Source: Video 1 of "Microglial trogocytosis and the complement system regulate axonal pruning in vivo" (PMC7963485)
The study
The authors use two-photon imaging in living albino Xenopus laevis tadpoles to study microglia and their interactions with retinal ganglion cell axons in the developing optic tectum.

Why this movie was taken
It is part of the basic description of the cells marked by the microglial label. Fluorophore-conjugated IB4-isolectin (Alexa 594 in the methods) was injected into the third ventricle at least 48 h before imaging. No drug treatment or genetic change is mentioned for this movie. The parts run one after the other, each with a title card: A shows labeled cells in the optic tectum; B looks at the shape of labeled cells. The methods give tadpoles of stage 46-48, immobilised with pancuronium bromide, and z-stacks (1 µm steps) every 6 min for real-time imaging. Part A has an HH:MM timestamp; total duration and scale are not stated. It is unclear how much of part B lies within the usable frames, since the last one is a dimmed B title card.

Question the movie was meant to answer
What do the positions and shapes of IB4-isolectin-labeled cells look like over time in the living tadpole brain?

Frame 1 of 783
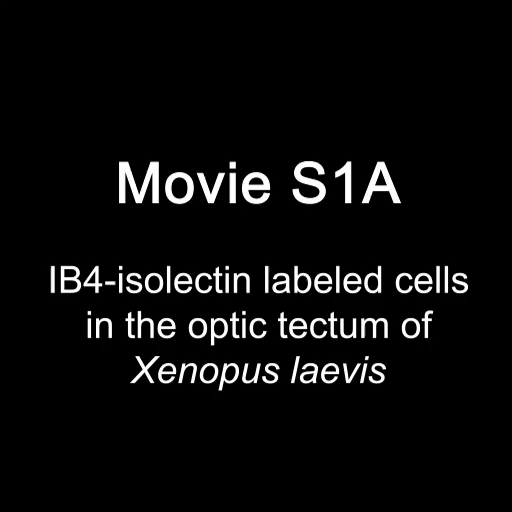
The system is the optic tectum of a living tadpole, where retinal ganglion cell axons from the eye arborise in a neuropil and synapse on tectal neurons, whose cell bodies pack nearer the ventricle. At stages 46–48 these arbors are still adding and withdrawing branches, as other work has shown. Microglia share this tissue. In vertebrates generally they descend from early myeloid progenitors that enter the brain from outside, then survey it with actin-driven processes, migrate, and engulf dying cells and pieces of neurons.

IB4-isolectin binds α-galactosyl sugars, which microglia and other macrophages carry on their surface, so dye injected into the third ventricle should reach these cells by spreading through the brain. Over 48 h they probably internalise some of it, so the signal may mark endosomes and lysosomes as well as membrane. The lectin can also bind vessel endothelium, so position, shape and movement must help tell microglia from other labelled structures. The movie asks where labelled cells sit, whether they move, and what forms they take in an untreated brain.

This opening frame is only the title card for part A, naming labelled cells in the tectum. No tissue is visible, so the cells' starting state is still unknown.

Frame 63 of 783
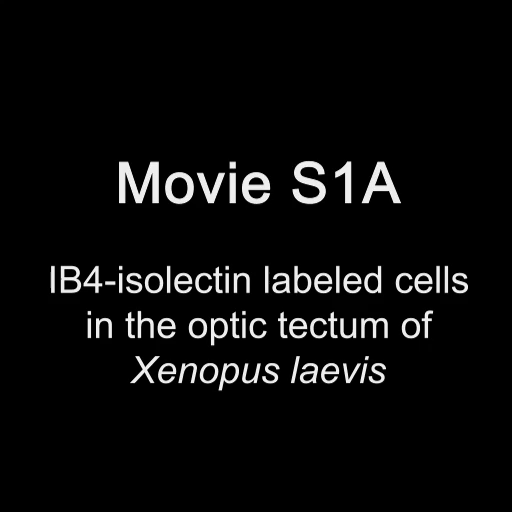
The tectum and its labelled cells are still out of view: the part A title card remains on screen, only starting to fade, so no biological time has been recorded and the cells' positions, shapes and movement are as unknown as before. The dimming belongs to the card and says nothing about IB4-isolectin signal or cell state.

When tissue appears, the 6-minute sampling given in the methods will limit what can be read from it. A microglial cell body that crawls over tens of minutes should be traceable from one stack to the next, whereas fine processes, which in other vertebrates extend and retract within minutes, may look as if they jump between shapes. Labelled endothelium, by contrast, should keep its place along a vessel, so displacement through the tissue will be the first useful test of which labelled structures are microglia.

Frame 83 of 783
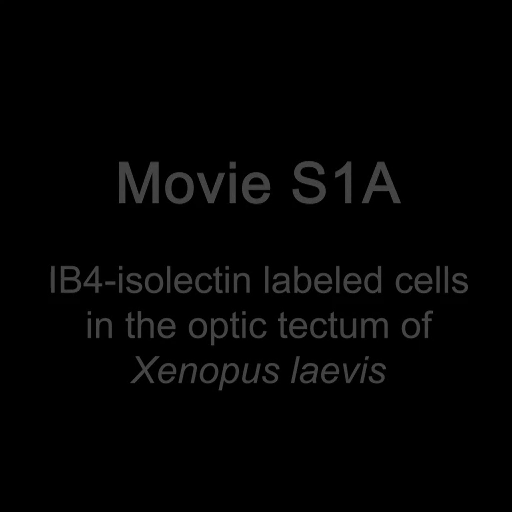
The tectum and its IB4-isolectin-labelled cells have still not come into view: only the part A title card is present, now nearly faded out, so this interval adds no biological time and neither supports nor weakens the earlier expectations about microglial position, shape or movement.

One further point bears on reading the first tissue frames. The dye was given at least 48 h before imaging, so the recording should open on cells that have already bound or taken up lectin, not on labelling in progress. A labelled cell that appears later would therefore more likely have moved into the imaged volume than have just acquired dye, although slow uptake from residual lectin cannot be excluded. The tadpole is paralysed with pancuronium, which blocks skeletal muscle but should leave actin-driven microglial crawling intact, so a cell that shifts relative to its labelled neighbours would probably be moving itself.

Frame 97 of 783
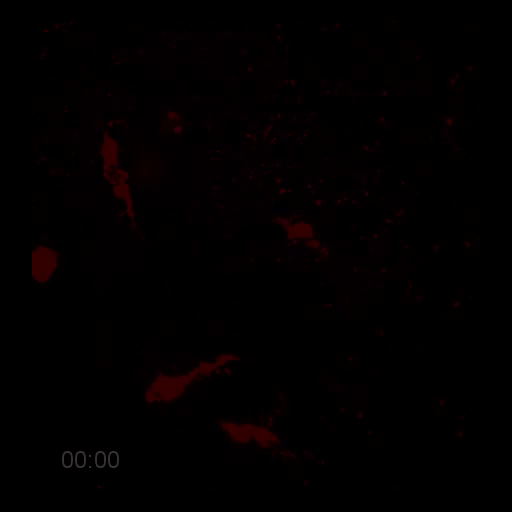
The tectum opens at 00:00 with a sparse population of separate IB4-isolectin-labelled cells, as expected for microglia, each occupying its own stretch of tissue. Four are elongated or irregular: one has a broad body drawn out into a single long, tapering process, another is a narrow spindle with a constricted middle, and two are more compact with short, ragged extensions. A fifth, cut off by the edge of the field, looks rounded. Because the cells are isolated and do not join into a branching tube, endothelium is a less likely source of these large profiles, though movement must still test this.

The long process could be a leading protrusion or a trailing tail; one time point cannot say which. Small lectin-positive puncta are scattered through part of the tissue, perhaps lectin aggregates, vesicles in other cells or microglial debris. The picture is still fading in, so thin processes may be hidden and brightness says nothing about lectin load.

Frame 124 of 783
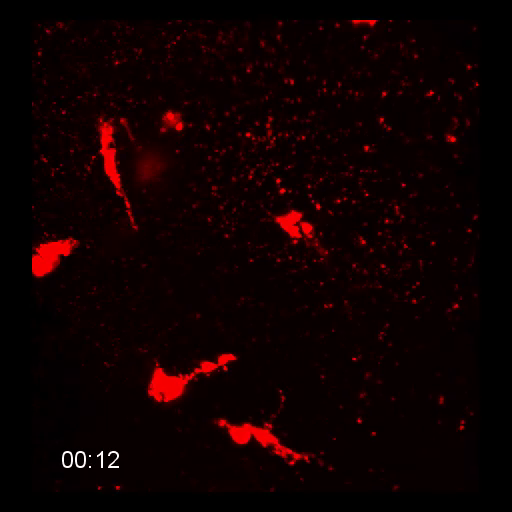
The labelled cells remodel within 12 minutes, behaving like motile microglia and unlike vessel endothelium. The rounded cell at the field edge pushes a broad, blunt protrusion into the tectum, so its compact form was not a fixed state. The spindle loses its mid-body bulge and becomes a slimmer, straighter rod. The long-process cell rounds its body while the process thins into a beaded strand whose tip barely moves. Its lower neighbour lengthens at both ends, and the central cell breaks into lobes.

Most bodies stay near their starting positions and many puncta hold theirs, so tissue drift cannot explain these differing changes. Actin assembly probably drives the protrusions, with actomyosin contraction rounding the bodies; the beads may be lectin-filled vesicles or cytoplasm squeezed along a thin process. Front and rear remain undecided. Another labelled profile appears at a different field edge, probably a cell entering the volume. The overall brightening is the fade-in and does not report lectin uptake.

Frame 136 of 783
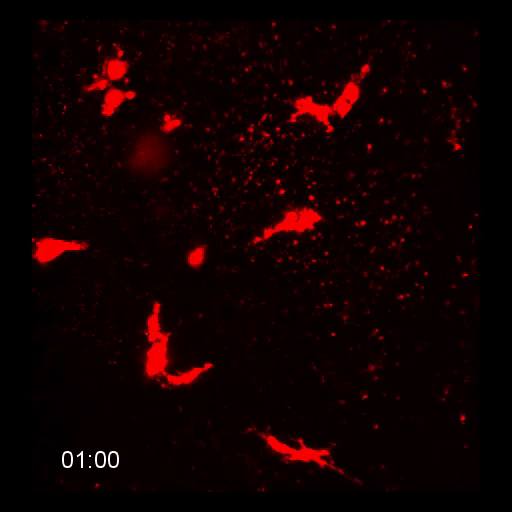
The labelled cells now crawl through the tectum as well as change shape, while many puncta stay put, which strengthens the case that they are microglia. The spindle moves off opposite its long thin process: its front swells by 00:30, the process is gone by 00:48, and by 01:00 it is two rounded lobes with short side branches. That process was therefore a trailing tail. The long-process cell grows a new arm at an angle and shifts its body into it, while the old beaded process lags and slowly shortens. The lower cell slides along its own axis.

The profile at the field edge was indeed an entering cell. It crosses in by 00:30, encloses a gap at 00:48, then becomes two masses joined by a thin neck. Probably cytoplasm, perhaps with the nucleus, is squeezed between obstacles by actomyosin contraction.

The central cell stays put, its lobes rejoining and a new process extending, so lobing was not fragmentation. A small compact body, present by 00:30, probably rose from another depth.

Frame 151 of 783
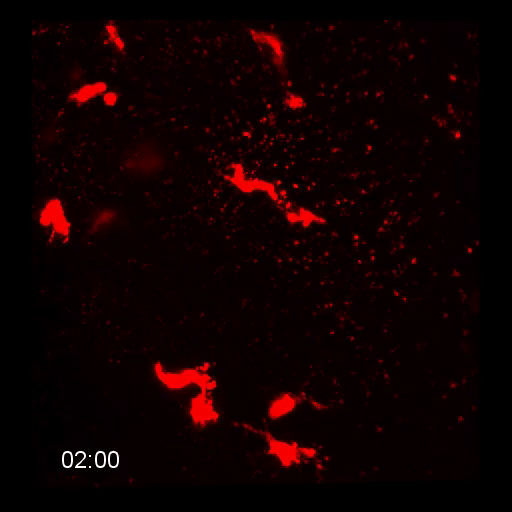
The microglia move in bouts, pausing and then throwing the body along a chosen process. The central cell barely shifts until 01:24, then sends out an arm at a sharp angle by 01:36. Its old process is nearly gone by 01:48, and by 02:00 much of the cell lies in the new arm, joined to the rear by a beaded neck. The L-shaped cell likewise holds its form, thins its old arm, then advances into the other one. The cell that entered earlier does not go deeper into the field: it gathers its two masses into one by 01:18, shrinks to a small body, and by 02:00 has sent most of itself along a dim strand back to the edge it came from, leaving that body behind as its probable rear. Its exit point lies to one side of its entry, so it turned and did not simply retrace its path.

This suggests competing protrusions: one gains a hold on its surroundings, then actomyosin contraction pulls the cytoplasm and perhaps the nucleus through. Actin and myosin are not visible here.

The first field-edge cell retracts its arm and stretches at right angles, though crowding makes its later path uncertain. Compact bodies vanish while another appears beside the lower cell, probably by moving in depth.

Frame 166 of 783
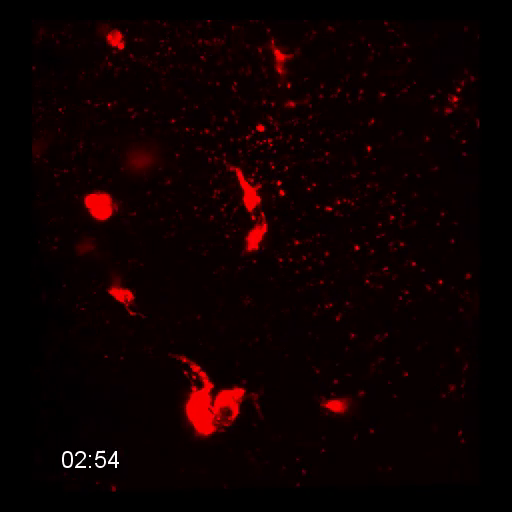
Neighbouring microglia now meet, and one may be wrapping around something. The L-shaped cell pulls in its old arm by 02:06 and has rounded up by 02:24. The spindle-like lower cell advances on it, reaching toward it with a bent front and dragging a beaded tail, then gathers into a compact body against its neighbour by 02:48. By 02:54 this newcomer curves around a dark, rounded space, which could be a phagocytic cup or vacuole, but also a nucleus that excludes lectin or a gap between folds. Nothing shows what lies inside, and the two cells could be stacked in depth. The rounded cell meanwhile extends a long process away from the contact.

The central cell supports the competing-protrusion idea: it stretches a thin process forward until 02:36, forks by 02:48, and by 02:54 has abandoned that path for the other branch.

At the field edge, one profile at 02:06 becomes two bodies abutting end to end at 02:12. A dim body beside it at 02:00 favours a second cell rising from another depth, though division is not excluded. By 02:24 one rounds up, with dark gaps inside that close by 02:48, and stays put; the other dims, probably sinking, and by 02:54 a small cell with a thin process has appeared just beyond it. The compact cell beside the lower pair goes through lobed shapes, moves away and dims, probably changing depth.

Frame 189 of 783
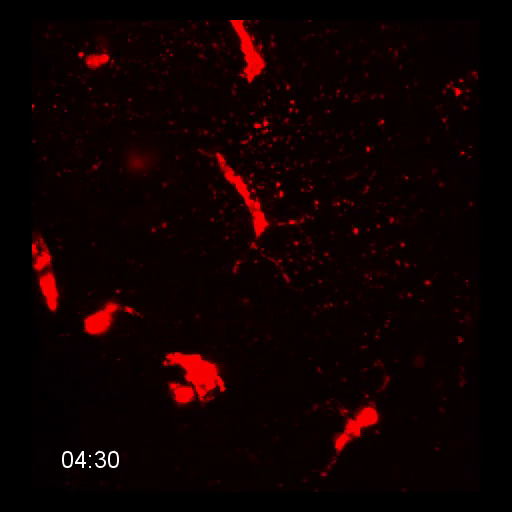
The microglia keep crawling, but they do not hold a course. The central cell forks and shifts its body toward one end until 04:00, then reverses: by 04:30 it is a slim rod extended the opposite way, with fine branches left at its former front. This extends the competing-protrusion idea, since an arm that has already drawn in the body can still lose. Probably contraction becomes the stronger force there as adhesion weakens.

The possible phagocytic cup is weakened: the dark space has closed by 03:12, leaving a solid body, with no lasting vacuole to suggest stored cargo. A transient fold or gap now fits better, although fast digestion or a change in depth remains possible. The two cells stay close, spread into ragged arms by 04:00, and form a crescent beside a rounded body by 04:30; whether both remain is unclear.

The long-stationary rounded cell leaves its place between 03:24 and 03:42, probably becoming the round cell beside the compact one. That cell pauses, then appears to stretch along the field edge. Rounding therefore looks like a pause between moves.

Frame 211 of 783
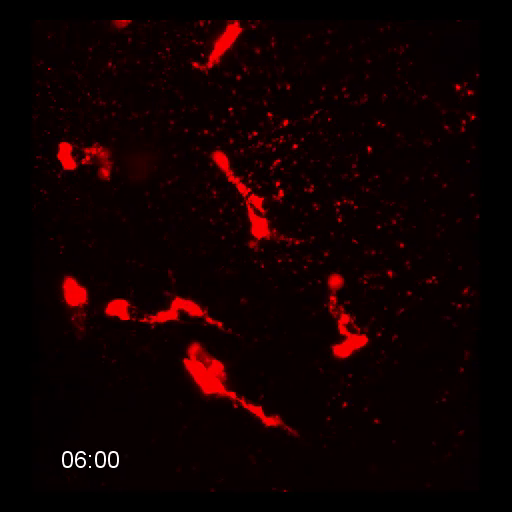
The microglia now show the steps of a move clearly: a thin process goes first and the body follows. The spindle at one side lies crosswise at 05:00, raises a slender arm at 05:18, swings its whole body into that axis by 05:36, and by 06:00 has climbed along it, with a rounded bulb at the process tip. The cell with the thin process near the opposite field edge does likewise, pouring much of itself into its arm and leaving a rear lobe. Probably actin extends the arm, adhesion holds it, and myosin pulls the body up.

Success is not guaranteed. The central cell spreads a forked front by 05:00, then withdraws it, and by 06:00 most of its mass is back at the other end.

The close pair gathers into one compact profile, with dimmer rounded bodies against it, perhaps the second cell at another depth or engulfed material. A fine process from it, visible at 05:18, thickens and lengthens while the body stays put. The edge cell rounds up again, supporting rounding as a pause.

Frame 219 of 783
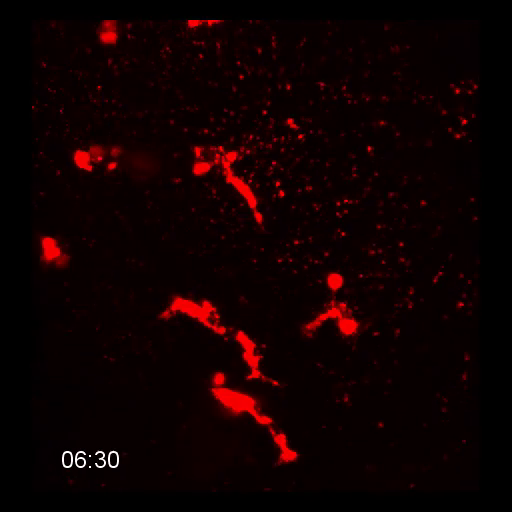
The microglia now complete moves whose first steps were seen earlier: the rear is hauled along the track the front laid down. In the cell that left a rear lobe, the lobe is still round at 06:06, points into the path by 06:12, reaches the bend by 06:24 and has turned it by 06:30, while the front keeps advancing. Probably actomyosin contraction squeezes the rear, perhaps with the nucleus, through the thin neck. The neck becomes too faint to trace, so two cells in file remain possible.

The former close pair also moves: its body slides into the process that had extended ahead. A small rounded body reappears at its rear, so a trailing lobe or carried cargo fits better than a separate neighbour.

Protrusion does not always commit a cell. The side spindle's bulb stays fixed while its body shifts only slightly and sends out another arm. The central cell reverses again, drawing its mass toward the far end by 06:24, then re-elongating. Another cell curls into a hook and largely leaves the field.

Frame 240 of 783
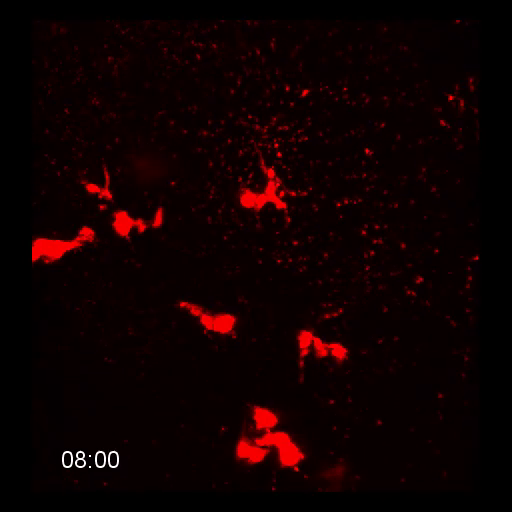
Two microglia reach toward each other, appear to touch, then both withdraw. The two masses in file are joined into one long body by 06:48, so that was probably a single stretched cell. Its thin front process meets an arm from the side spindle by 06:54 and stays there until at least 07:36, with its tip reaching past the arm. By 07:42 the long cell has drawn back this front process and a second thin process at its other end, while the spindle's arm still stands and a branch grows from its far side. By 08:00 the long cell has gathered around a rounded body and the spindle has shortened. Contact-triggered retraction, perhaps by local loss of actin growth and adhesion, remains possible. But about 40 minutes of apparent contact, and retraction at both ends of the long cell, fit a whole-cell contraction at least as well, and the processes may lie at different depths. The spindle had already reabsorbed its bulb by 07:12.

The upper-side cell repeats the process-first move: a fine process points ahead at 07:24, its body follows by 07:42, and a remnant lies behind at 08:00. The central cell also draws its rear mass forward between 07:12 and 07:24. The lowest cell develops a trailing lobe, while a dim neighbour brightens beside it, probably rising from another depth.

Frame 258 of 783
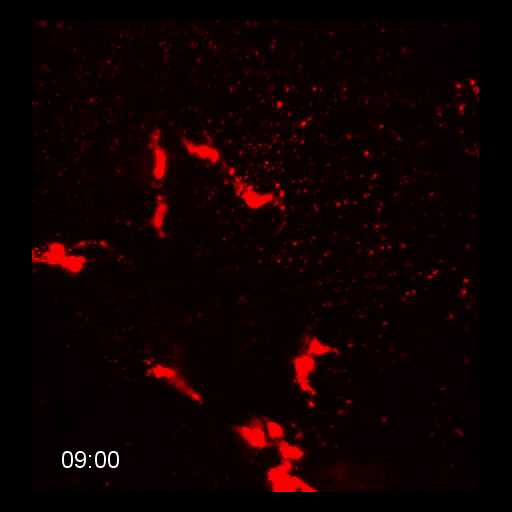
Three microglia use the process-first step to make sharp turns, so they probably follow winding gaps in the tissue. The upper-side cell probes before it commits: a short arm bends round the corner at 08:00, is gone by 08:12, and a thin arm stands there again by 08:30 while the old remnant still trails behind. By 08:48 the front has filled that arm and the remnant has been reeled in, leaving a rear lobe that elongates toward the corner at 08:54 and rounds it by 09:00. The rear changes shape as it passes, as expected if contraction pulls a stiff part, perhaps the nucleus, through a tight bend.

The central cell gathers at one end by 08:30, then sends its front back the other way, and its two masses are linked by a beaded neck at 09:00. The middle cell leaves a dim, hooked trail at 08:30, probably deeper tissue, then stretches to the lowest cluster by 08:48 and shortens away by 09:00. That resembles the earlier contact and withdrawal, though contact is unproven. The edge cell instead holds a thin process for most of the hour without its body following, so it may be sampling.

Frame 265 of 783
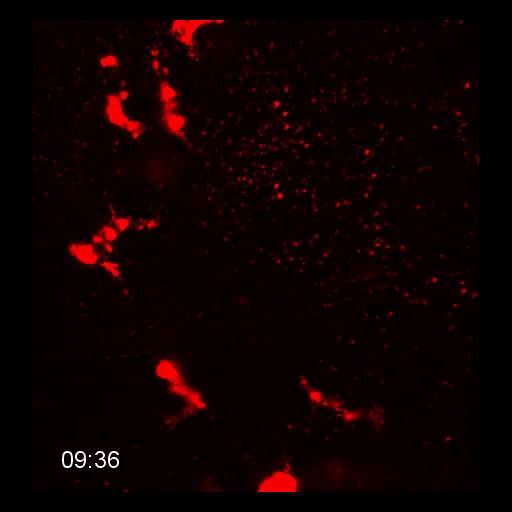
Two microglia converge on the same small stretch of tissue, then leave by separate routes, which would fit shared narrow paths. The cell with the beaded neck draws up its rear by 09:12 and heads on past its neighbour, with a fine tail still pointing back along its old track. The neighbour, stretched in two masses, turns off at the junction, and its rear mass follows as small lobes by 09:18. Identities rest on that tail, because the cells nearly overlap at 09:12; they could have crossed at different depths, and contact is unproven.

The middle cell rounds up by 09:12, shows a dark centre until 09:24, extends a fine process and moves into it by 09:36. The centre then closes, so a nucleus, vacuole or fold all remain possible, and rounding again looks like a pause. The edge cell now moves inward and forks into beaded arms, so its earlier sampling may have preceded commitment. The lowest cluster slides mostly out of the field, leaving one body cut by the edge. The lower side cell thins and dims, probably changing depth, while another enters at the opposite edge.

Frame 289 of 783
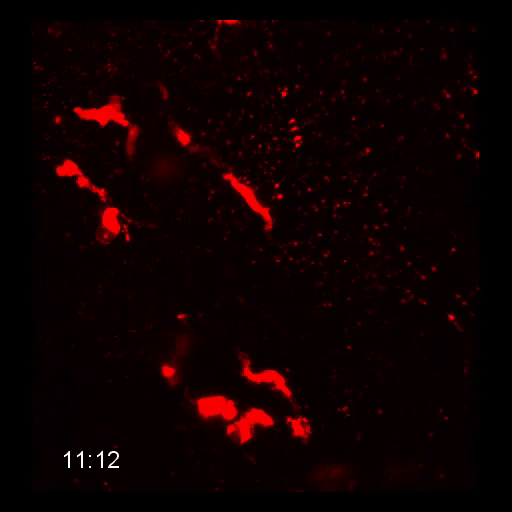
The microglia pause, then commit quickly, and one doubles back. The upper rod-like cell holds its body almost in place for about an hour. Its fine process still points back along its old track, drops from view between about 10:00 and 10:30, and is out again by 10:36. Between 10:54 and 11:12 the cell surges along that line as a long rod, leaving a rear lobe and remnant behind. The rod lies largely over the track the cell occupied around 09:00, so what had been its tail has become its front. Probably the process regained firm adhesion before contraction pulled the cytoplasm forward, and the old track may simply be the easiest path. The cell has thus re-entered the puncta-rich tissue it left, so microglia can cross that border both ways.

At the lower edge, the cluster that had slid out, or cells like it, comes back along a similar route. A thin process leads at 09:48, bodies fill its path by 10:24, and the overlapping masses resolve into a rounded and a lobed profile by 10:54, so the entering mass was probably two cells in file rather than one dividing. A third crawls in beside them, bending as it goes. Meanwhile the middle cell dims, rounds up and shrinks, probably changing depth.

The left cell becomes two masses joined by a thin strand from 10:00 onward; a stretched cell or two touching cells would both fit.

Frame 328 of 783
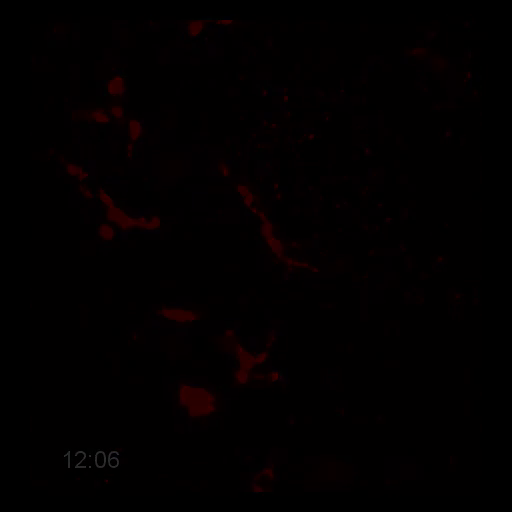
The microglia end part A still moving, after about 12 hours. The rod-like cell follows its surge with a finer step: by 12:00 a thin process bends off at its front, while the rear remnant is drawn along the old track. The left cell's two masses form one continuous body by 11:36, favouring a single stretched cell. By 12:06 it has an arm along the line of the fine process seen at 11:12, leaving a rounded body behind.

The lower cells show that forms interconvert. The bent cell becomes a forked, ragged-armed cell, while its rounded and lobed neighbours merge in outline by 11:36 and leave one compact profile by 12:00; overlap followed by a depth change is likelier than fusion. The upper-left cell becomes a string of lobes, probably cytoplasm pinched along a thin path, though fragmentation is possible.

A spindle appears between 12:00 and 12:06, probably rising from another depth. The final dimming is an edit and does not report lectin loss.

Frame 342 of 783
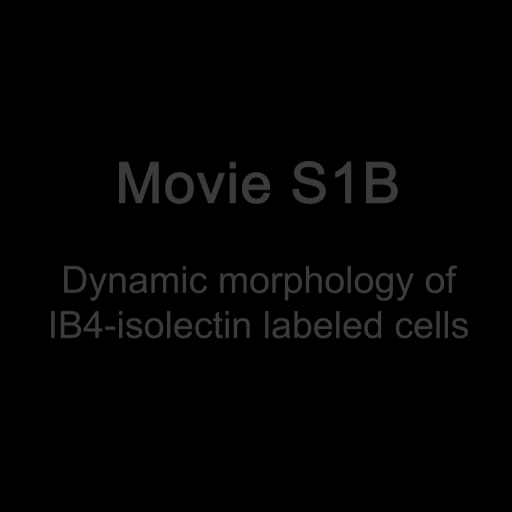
The microglia are out of view between the two parts, so no biological time is recorded: part A has faded out and the part B title card, announcing the dynamic morphology of labelled cells, is fading in. Nothing here shows what the cells did after 12:06, and part B need not follow the same cells or animal.

Part A leaves a working model: IB4-isolectin-labelled cells crawl as individuals, send out competing processes, draw the body into one of them and often round up between moves. They were still doing so after 12 hours, so the rounded forms look like passing states, with no visible general shift toward rounding. What remains open is whether the beads and narrow necks are continuous cytoplasm, and whether dark spaces are nuclei, vacuoles or folds. A closer view of single cells could help settle both.

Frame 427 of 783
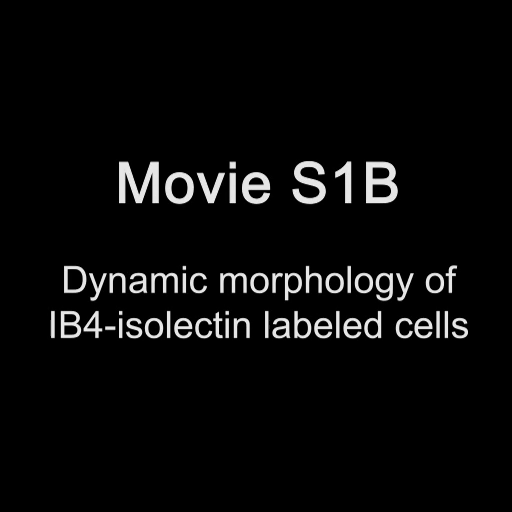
The microglia remain out of view: only the part B title card is shown, now just starting to fade, so no biological time has passed and part A's working model is neither strengthened nor weakened.

The card's wording, dynamic morphology, makes shape the next question. In mature mammalian brain, resting microglia usually keep a fixed body and survey with many fine branches, whereas in young vertebrate brains they are often amoeboid and mobile. Part A's cells, with few processes and travelling bodies, sit nearer the second form, probably because the tadpole tectum is still developing, though branches too thin or too weakly labelled to detect could make them look simpler than they are. If part B resolves single cells more finely, a body that holds still while many tips extend and retract would point to surveillance, while a body repeatedly flowing into one process would support the crawling already seen.

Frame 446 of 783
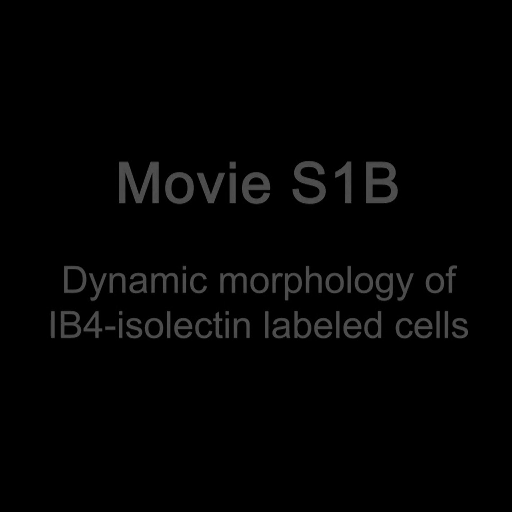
The labelled microglia are still out of view while the part B title card fades, so no biological time passes and their finer shape changes remain unseen. The dimming says nothing about lectin in the cells.

The evidence so far therefore comes from part A alone. There, sparse cells crawled individually for about 12 hours and passed between spindle, branched, lobed and rounded forms, which fits mobile microglia in a developing brain better than fixed endothelium. Lectin binding and crawling would also fit other tissue macrophages, so microglial identity is well supported but not proven by this movie. Retinal axons and tectal neurons carry no visible label here, so whether the cells were travelling through neuropil or cell-body layer, and whether they touched or engulfed axon material, cannot be judged. The shared narrow routes likewise remain a guess about unseen tissue structure.

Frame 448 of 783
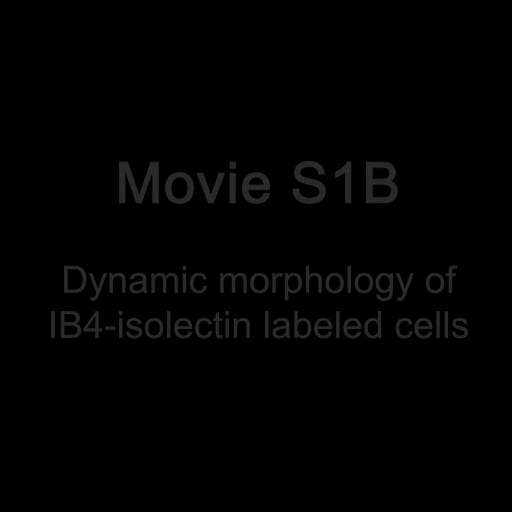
The microglia are still out of view, with only the fading part B title card on screen, so no biological time passes and part A's account of crawling, shape-changing cells stands unchanged. The dimming is an edit and does not report a loss of lectin.

As no part B tissue has appeared yet, the evidence on morphology so far comes from part A alone. It answers the question at the level of whole cells: lectin-labelled cells are sparse, change position over tens of minutes, and pass between rod, forked, lobed and rounded forms, so shape at one moment probably reflects a step in movement more than a fixed cell type. It does not resolve whether fine tips survey the tissue between 6-minute samples, or what the dark centres and beaded necks contain. With no treatment and no labelled axons, what guides the cells, and whether they engulf axon material, remain open.

